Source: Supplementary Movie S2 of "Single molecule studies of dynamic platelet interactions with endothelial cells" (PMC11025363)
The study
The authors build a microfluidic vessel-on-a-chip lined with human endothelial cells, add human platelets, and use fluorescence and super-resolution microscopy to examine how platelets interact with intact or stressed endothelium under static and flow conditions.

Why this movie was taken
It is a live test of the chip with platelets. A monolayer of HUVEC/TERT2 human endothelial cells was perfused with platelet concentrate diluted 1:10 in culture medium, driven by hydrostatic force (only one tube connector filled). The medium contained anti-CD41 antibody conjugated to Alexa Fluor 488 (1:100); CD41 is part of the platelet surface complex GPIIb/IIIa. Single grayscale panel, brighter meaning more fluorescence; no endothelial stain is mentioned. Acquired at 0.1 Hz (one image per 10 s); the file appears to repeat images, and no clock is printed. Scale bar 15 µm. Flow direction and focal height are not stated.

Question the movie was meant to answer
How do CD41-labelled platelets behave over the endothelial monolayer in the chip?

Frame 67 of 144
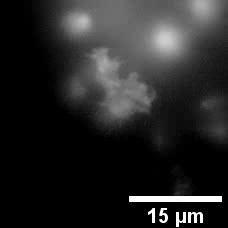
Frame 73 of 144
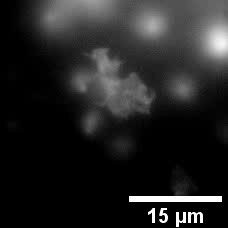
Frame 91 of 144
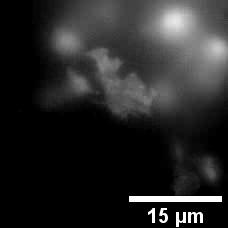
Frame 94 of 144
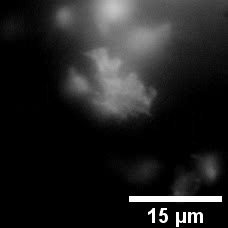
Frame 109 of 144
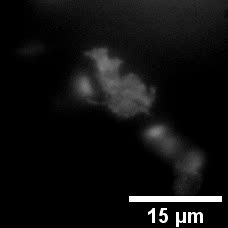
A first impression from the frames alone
Two free platelets or small aggregates seem to drift together over three images, giving a possible flow direction and a slow speed. Seen in frames: in 85, 89 and 91 (three consecutive images) a bright body near the patch's narrow end and a second one far to its side both shift toward the tethered-platelet side. By eye they move about 2 µm, then about 5 µm, while their spacing stays near 18 µm. The notes treated free platelets as replaced at every image and flow direction as unreadable, and they tested only return to the same place, not shared displacement. Established: bodies at similar heights in one laminar stream should move in parallel. Inference: the flow here may briefly be only a few tenths of a µm/s, well below the 5.8 µm/s cited from the companion run, perhaps because the hydrostatic head is falling or the bodies lie close to the wall. A chance pairing of similar blurs remains possible, and positions are eye estimates.

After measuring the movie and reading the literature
Unattached platelets mostly drift leftward throughout the movie
Blurred platelets above the cell layer look freshly scattered in every image, but in 39 of 47 image-to-image steps the pattern matches better with a leftward shift of about 10 µm than with the same shift to the right, so the flow direction can be read from the movie as a whole, though not from the three images first noticed.

The first reader saw two blurred bodies shift together over three images and suggested that the flow was briefly readable and slow. Their estimates are right: 2.4-3.1 µm, then 4.5-4.9 µm, with spacing near 18-19 µm. As evidence the trio fails. 48% of shuffled orders contain a comparable event, and in both flagged steps the movie's usual drift signal is missing. A true short slow spell or wrong identities would both give this; a few bodies per image cannot decide.

The test the reader proposed succeeds for the whole movie. There are 48 unique images, each stored three times. With the attached patch masked, consecutive images correlate at a leftward shift of 60 px (0.30; highest of 500 null draws 0.17; mirror 0.02). Left beats its mirror in 39 of 47 steps, but in 17-22 of 42-46 at longer lags; the attached patch moves at most 1 px. Body matching agrees, 68 to 23. Removing the flagged images leaves -58 px. At the stated 10 s this is about 1 µm/s.

The cause is untested: no no-flow control, tracer, height or fast imaging exists. Near-wall advection is the ordinary choice. Sampling selects slow bodies, since anything at 5.8 µm/s leaves the 37 µm field between images, so this is not the mean flow. Against a simple picture, 8 steps do not favour left, blur does not predict speed, and late images also carry a component near -105 px. A falling head is unsupported. Tethered rolling remains possible.

Companion Movie S1 flows left in 60 of 60 sampled steps, as plotted in Supplementary Fig. S2a; Fig. 1B marks leftward pumped flow. Its calibration needs care. Its mean shift is 8.7-11.8 px per frame; with its 15 µm bar and 0.48 Hz that is 0.7-0.9 µm/s, not 5.8. Fig. S2a appears, by eye, to show the same field with a 50 µm bar, 137 µm wide instead of 83 µm. That bar with 0.48 s per frame would give about 4.9-6.6 µm/s. That '0.48 Hz' meant 0.48 s is inference only. As labelled, the two movies drift similarly, so the contrast with 5.8 µm/s may be calibration and not biology.

The paper reports platelets flowing in S2 but, in what was read, neither direction nor speed. The result is useful for reading this one movie, but ordinary.

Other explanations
1) Chance pairing of blurs. For the flagged trio, about 70% for at least one wrong link (48% of shuffles; faster neighbouring steps). For the movie-wide drift, rejected.
2) Stage drift or static illumination bias. Patch moves at most 1 px, and long-lag pairs were subtracted. Below 2%.
3) A brief slow spell at images 29-31 (the reader's reading). For: the usual -60 px signal is missing there and step 30→31 has weak support at -20 to -40 px. Against: only a few bodies per image, and another link in step 29→30 is -74 px. Cannot be excluded; about 12%. A falling head as its cause is unsupported: S2 halves agree at -58 and -62 px, the last third shows if anything faster components, and S1 rises from 8.7 to 11.8 px per frame.
4) Tethered rolling or translocation instead of advection. Not testable at 0.1 Hz; about 8%.
5) Aliasing by regular spacing. No periodic repeat; unlikely.
6) Stated timing or scale wrong. Changes the speed, not the direction.

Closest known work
PMC11025363 (source; passages, supplement and figures opened) is the nearest. Same: assay, hydrostatic drive, leftward platelet drift tracked in Movie S1 and Fig. S2a. Differs: bright field, 0.48 Hz, stated 5.8 µm/s; S2 not analysed. New: only the direction and an approximate speed for S2.
PMC9004467 (passages opened): tracks red cells and separates wall velocity from bulk flow. Similar in idea; different cells, no endothelium measured here.
PMC12122956 (passages opened): head and flow gradually fall in gravity-driven chips. General support for the reader's rival; no platelets.
PMC8539585 (abstract only): distribution of platelet-sized particles near walls.
Five searches returned no closer report.

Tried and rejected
First shuffle test: 3 same-direction three-image windows against a shuffled mean of 0.28, but it did not correct for slowly varying body density (225 links against 179), so it was replaced by nulls from images 4-12 apart.
Per-step peaks are unreliable with few bodies; per-step left/right counts used instead.
Shear by blur: no clear difference; fine -58 px, coarse -60 px.
Slowing: the last third peaks at -104 to -106 px in two of three filters and -52 px in the third; unresolved.
Lag 2 in body matching and the fixed window shows no leftward excess (33:31, 19/46); that window does not cover the expected -120 px.
A check returned nothing; a check failed and was rerun as; the -10 px lag-1 peak in a check is a mask edge, so a check was used.
Fig. S2a and Movie S1 were matched by eye only; the figure could not be registered in the sandbox.

